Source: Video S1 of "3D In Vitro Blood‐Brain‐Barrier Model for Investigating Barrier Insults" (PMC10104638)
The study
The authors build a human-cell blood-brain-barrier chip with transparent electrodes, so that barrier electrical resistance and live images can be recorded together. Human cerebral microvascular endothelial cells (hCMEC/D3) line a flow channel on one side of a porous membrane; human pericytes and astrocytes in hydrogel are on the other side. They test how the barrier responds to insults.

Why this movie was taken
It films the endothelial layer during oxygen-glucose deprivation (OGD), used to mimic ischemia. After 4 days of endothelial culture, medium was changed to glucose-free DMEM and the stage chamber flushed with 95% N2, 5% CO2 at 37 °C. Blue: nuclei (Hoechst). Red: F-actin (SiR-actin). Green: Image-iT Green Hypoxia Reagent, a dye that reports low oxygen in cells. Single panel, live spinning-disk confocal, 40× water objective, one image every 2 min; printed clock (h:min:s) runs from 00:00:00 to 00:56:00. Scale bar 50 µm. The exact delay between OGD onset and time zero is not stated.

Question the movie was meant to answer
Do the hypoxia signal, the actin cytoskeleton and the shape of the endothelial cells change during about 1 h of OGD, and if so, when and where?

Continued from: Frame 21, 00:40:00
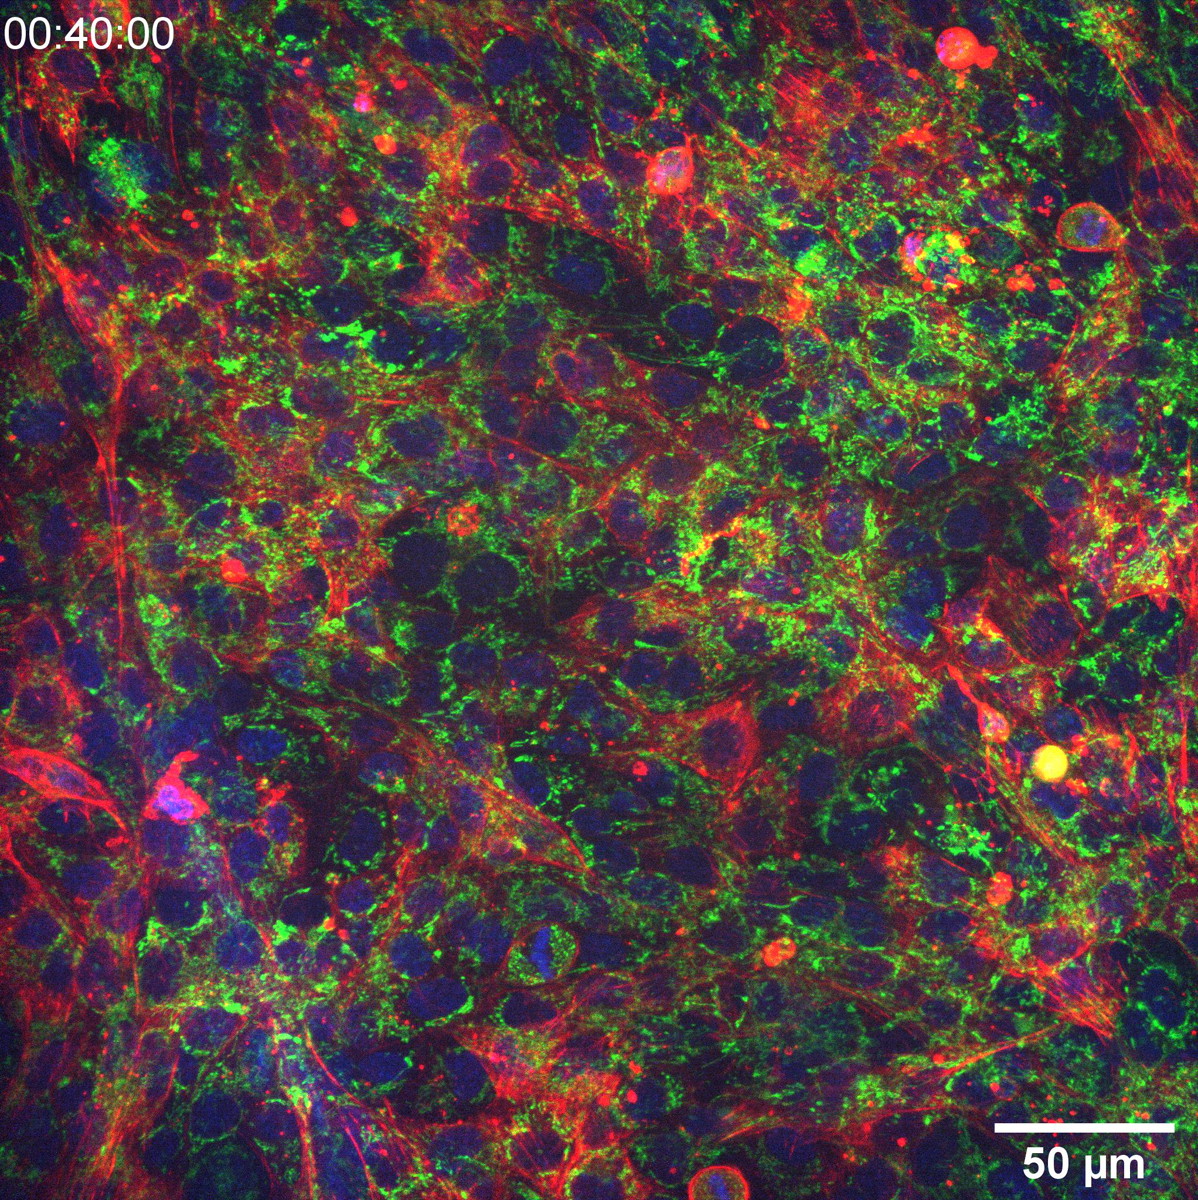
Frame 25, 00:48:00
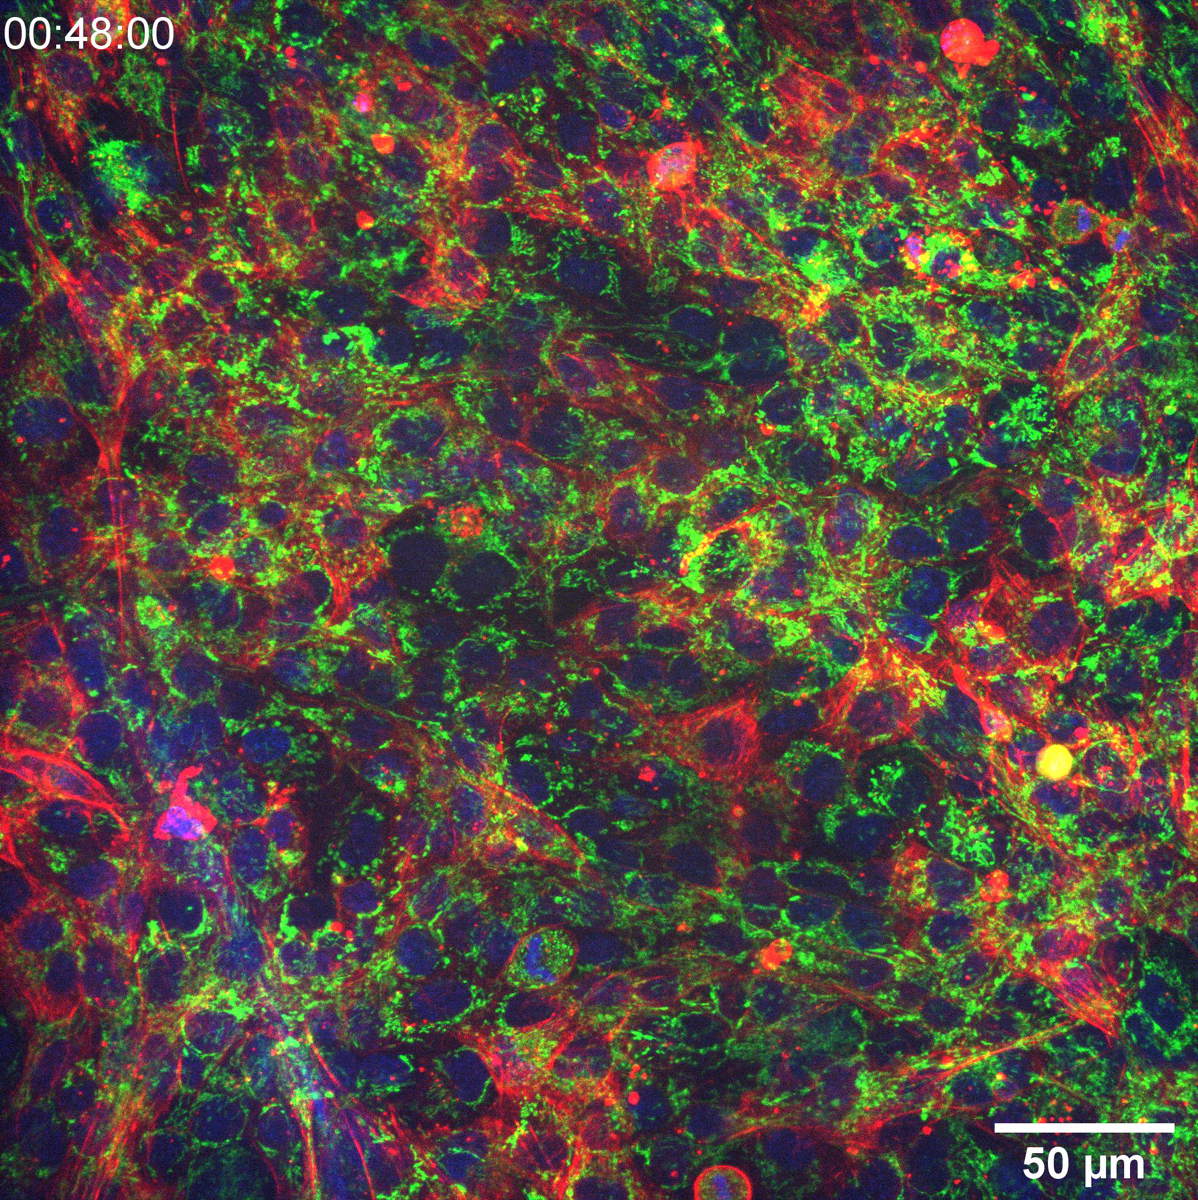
A dividing endothelial cell still has enough usable energy to separate its chromosomes and pinch in two under OGD. The first mitotic cell's chromatin, splitting at 40 min, forms two clearly separate masses at 42 min; the cell indents between them by 44 min, and by 46–48 min an actin-bright neck joins two rounded lobes. A spindle and an actin contractile ring presumably drive this; final abscission cannot be judged.

The second mitotic cell fares differently: its straight plate bends into an L from about 42 min without separating. The spindle may be tilting or losing its two-pole shape. The lower-edge cell holds a straight plate. At 48 min chromatin in a cell at the opposite edge of the field starts to clump.

The hypoxia dye gains about 13%, all before 46 min, then pauses; this does not mean oxygen is recovering.

F-actin signal has climbed slowly across the layer, about a third since 12 min and peaking near 46 min, mostly in granular and cortical form. More F-actin or continued SiR-actin uptake could cause this. It hides the fate of thin stress fibres, which remain sparser than at the start. The detached-looking, actin-bright body carries several lobes, suggesting blebbing of a dying cell, while no clear new gap opens.

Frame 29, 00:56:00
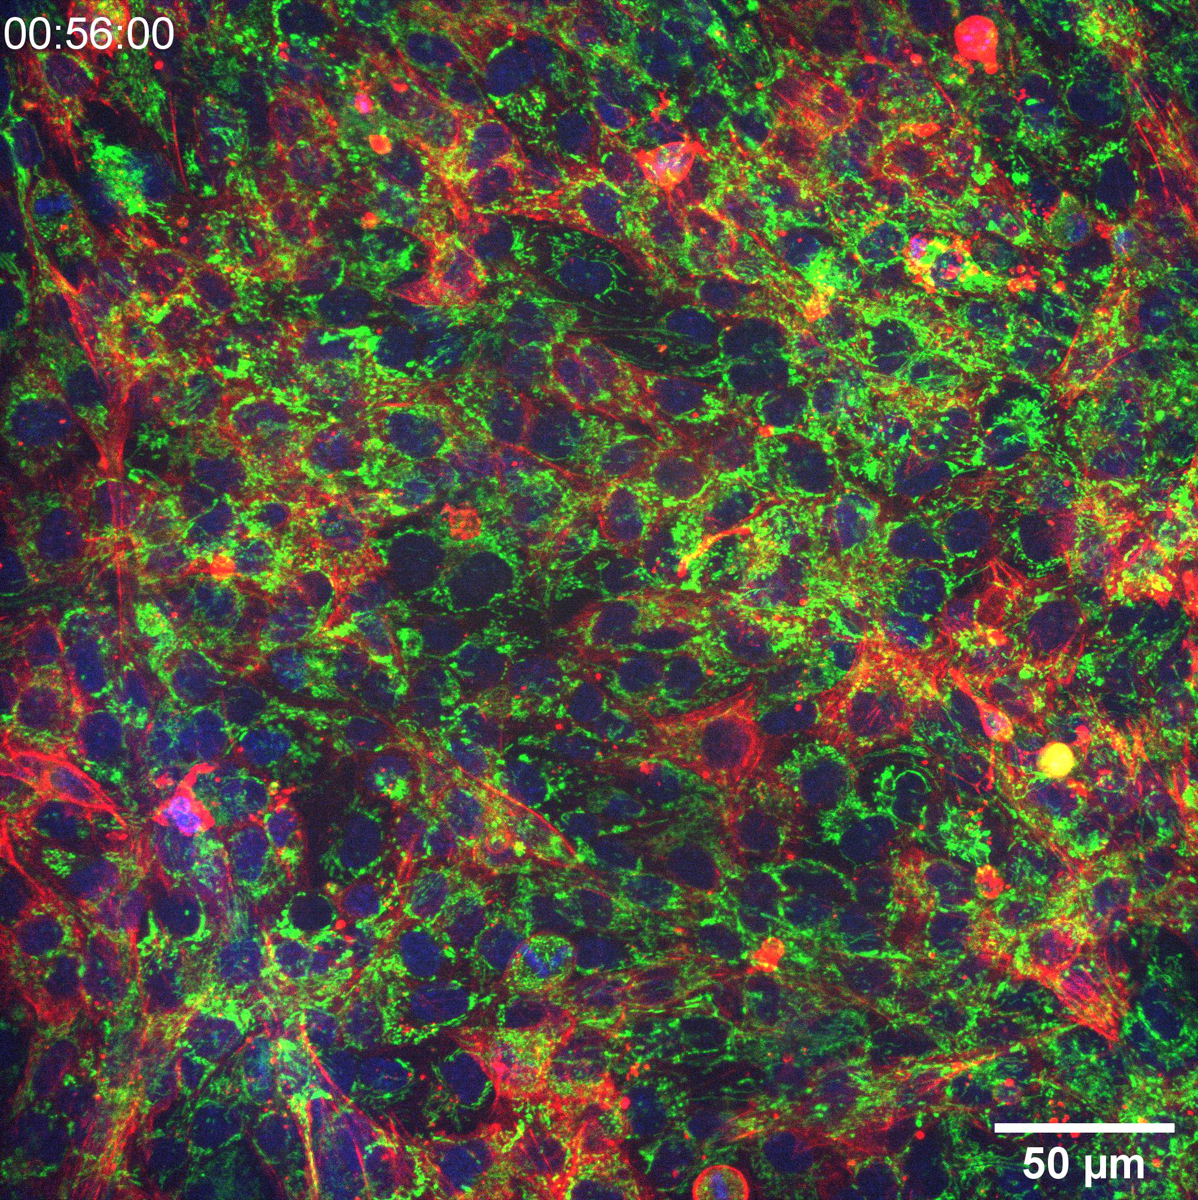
An endothelial cell enters mitosis after most of an hour of filming under OGD, with dye product already around its nucleus. This cell at the layer's edge has a round interphase nucleus at 46 min; its chromatin clumps at 48–50 min and gathers into a plate-like bar by 54–56 min as the cell rounds. Chromosome condensation and spindle assembly therefore still have fuel here.

The two daughter cells' compact chromatin becomes paler and broader from about 52 min, probably as it decondenses and nuclei re-form. Not every mitosis proceeds as well. The second cell's bent plate opens into a wide V by 56 min without separating, which could be tilt or a misshapen, perhaps multipolar, spindle. The lower-edge cell still holds a bar about 44 min after it first appeared, longer than the roughly 30 min the dividing cell needed, so delay is possible.

The hypoxia dye gains only about 4%, mostly between 50 and 54 min, so labelling has nearly levelled off.

Thick actin bundles fluctuate without steady loss, and no clear new gap opens. Damage stays local: the lobed actin-bright body draws in its side lobe and becomes rounder. Hypoxia thus registers widely before any layer-wide actin collapse, though barrier sealing remains untested here.

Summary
Brain endothelial cells form a barrier by sealing junctions that cortical actin supports, while stress fibres pull on them. Junction upkeep, actin turnover and mitosis all need ATP, so OGD tests how long these functions last. At 0 min the cells show long stress fibres, uneven F-actin and a few dying bodies. Hypoxia dye appears at 4 min in one step that also lifts dark areas, probably a recording change, and already rings about 86% of nuclei. It then climbs everywhere, slowly to about 18 min, faster at 20–46 min, and nearly levels off. As its product is irreversible (PMC12006948), this is not an oxygen curve. Compact cells lose thick actin shells by 16–24 min, at least one probably by flattening. Thin stress fibres become sparser, with focus a possible cause; thick bundles persist to 56 min, with no clear new gap. A few actin-bright cells round up or bleb. One cell begins anaphase at 40 min and pinches in two by 48 min; another enters mitosis at 48–50 min. Usable energy therefore remains in at least some cells.

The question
The movie answers partly. The hypoxia signal clearly rises, about fourfold around nuclei from 4 to 56 min, in perinuclear granules and threads throughout the layer; its true onset is hidden by the step at 4 min. Actin changes mostly cell by cell: compact cells lose their shells, thin fibres thin out early, thick bundles stay, and total SiR-actin signal climbs about a third between 12 and 46 min. A companion 3 h OGD film also brightens, so probe uptake may contribute. Most cells keep their spread shape; individual cells round, flatten, bleb or divide. The focus shift over the early frames weakens the actin comparison. Without a normoxic control, a known OGD onset or a junction marker, the movie cannot show that OGD caused these changes or whether the barrier leaked.

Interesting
Mitosis continues under OGD, but unevenly. One cell divides about 30 min after forming a plate. A rounded cell at the field's lower edge still holds a bar after 44 min, and a third cell's plate bends into a V without separating. In nematode embryos anoxia stops cells in metaphase but not anaphase and thins spindle microtubules within 30 min (PMC1343549); residual ATP or leftover oxygen may spare some cells here. Progression is fairly certain, delay uncertain. Test: time mitosis with labelled histone, tubulin and an ATP sensor, with and without OGD.

The dye marks mitochondria-like structures, long threads in some thin cells and granules in others. This could reflect local dye reduction or differing mitochondrial fission. Confidence is moderate for mitochondria, low for fission. Test: co-label mitochondria and repeat with fission blocked.

The largest actin change comes early, while hypoxia signal is weak. Medium exchange alone can loosen brain endothelial barriers (PMC6699694), so exchange or glucose loss could trigger it, or focus could mimic it. Confidence is low. Test: film full z-stacks during medium exchange, glucose loss and hypoxia separately.

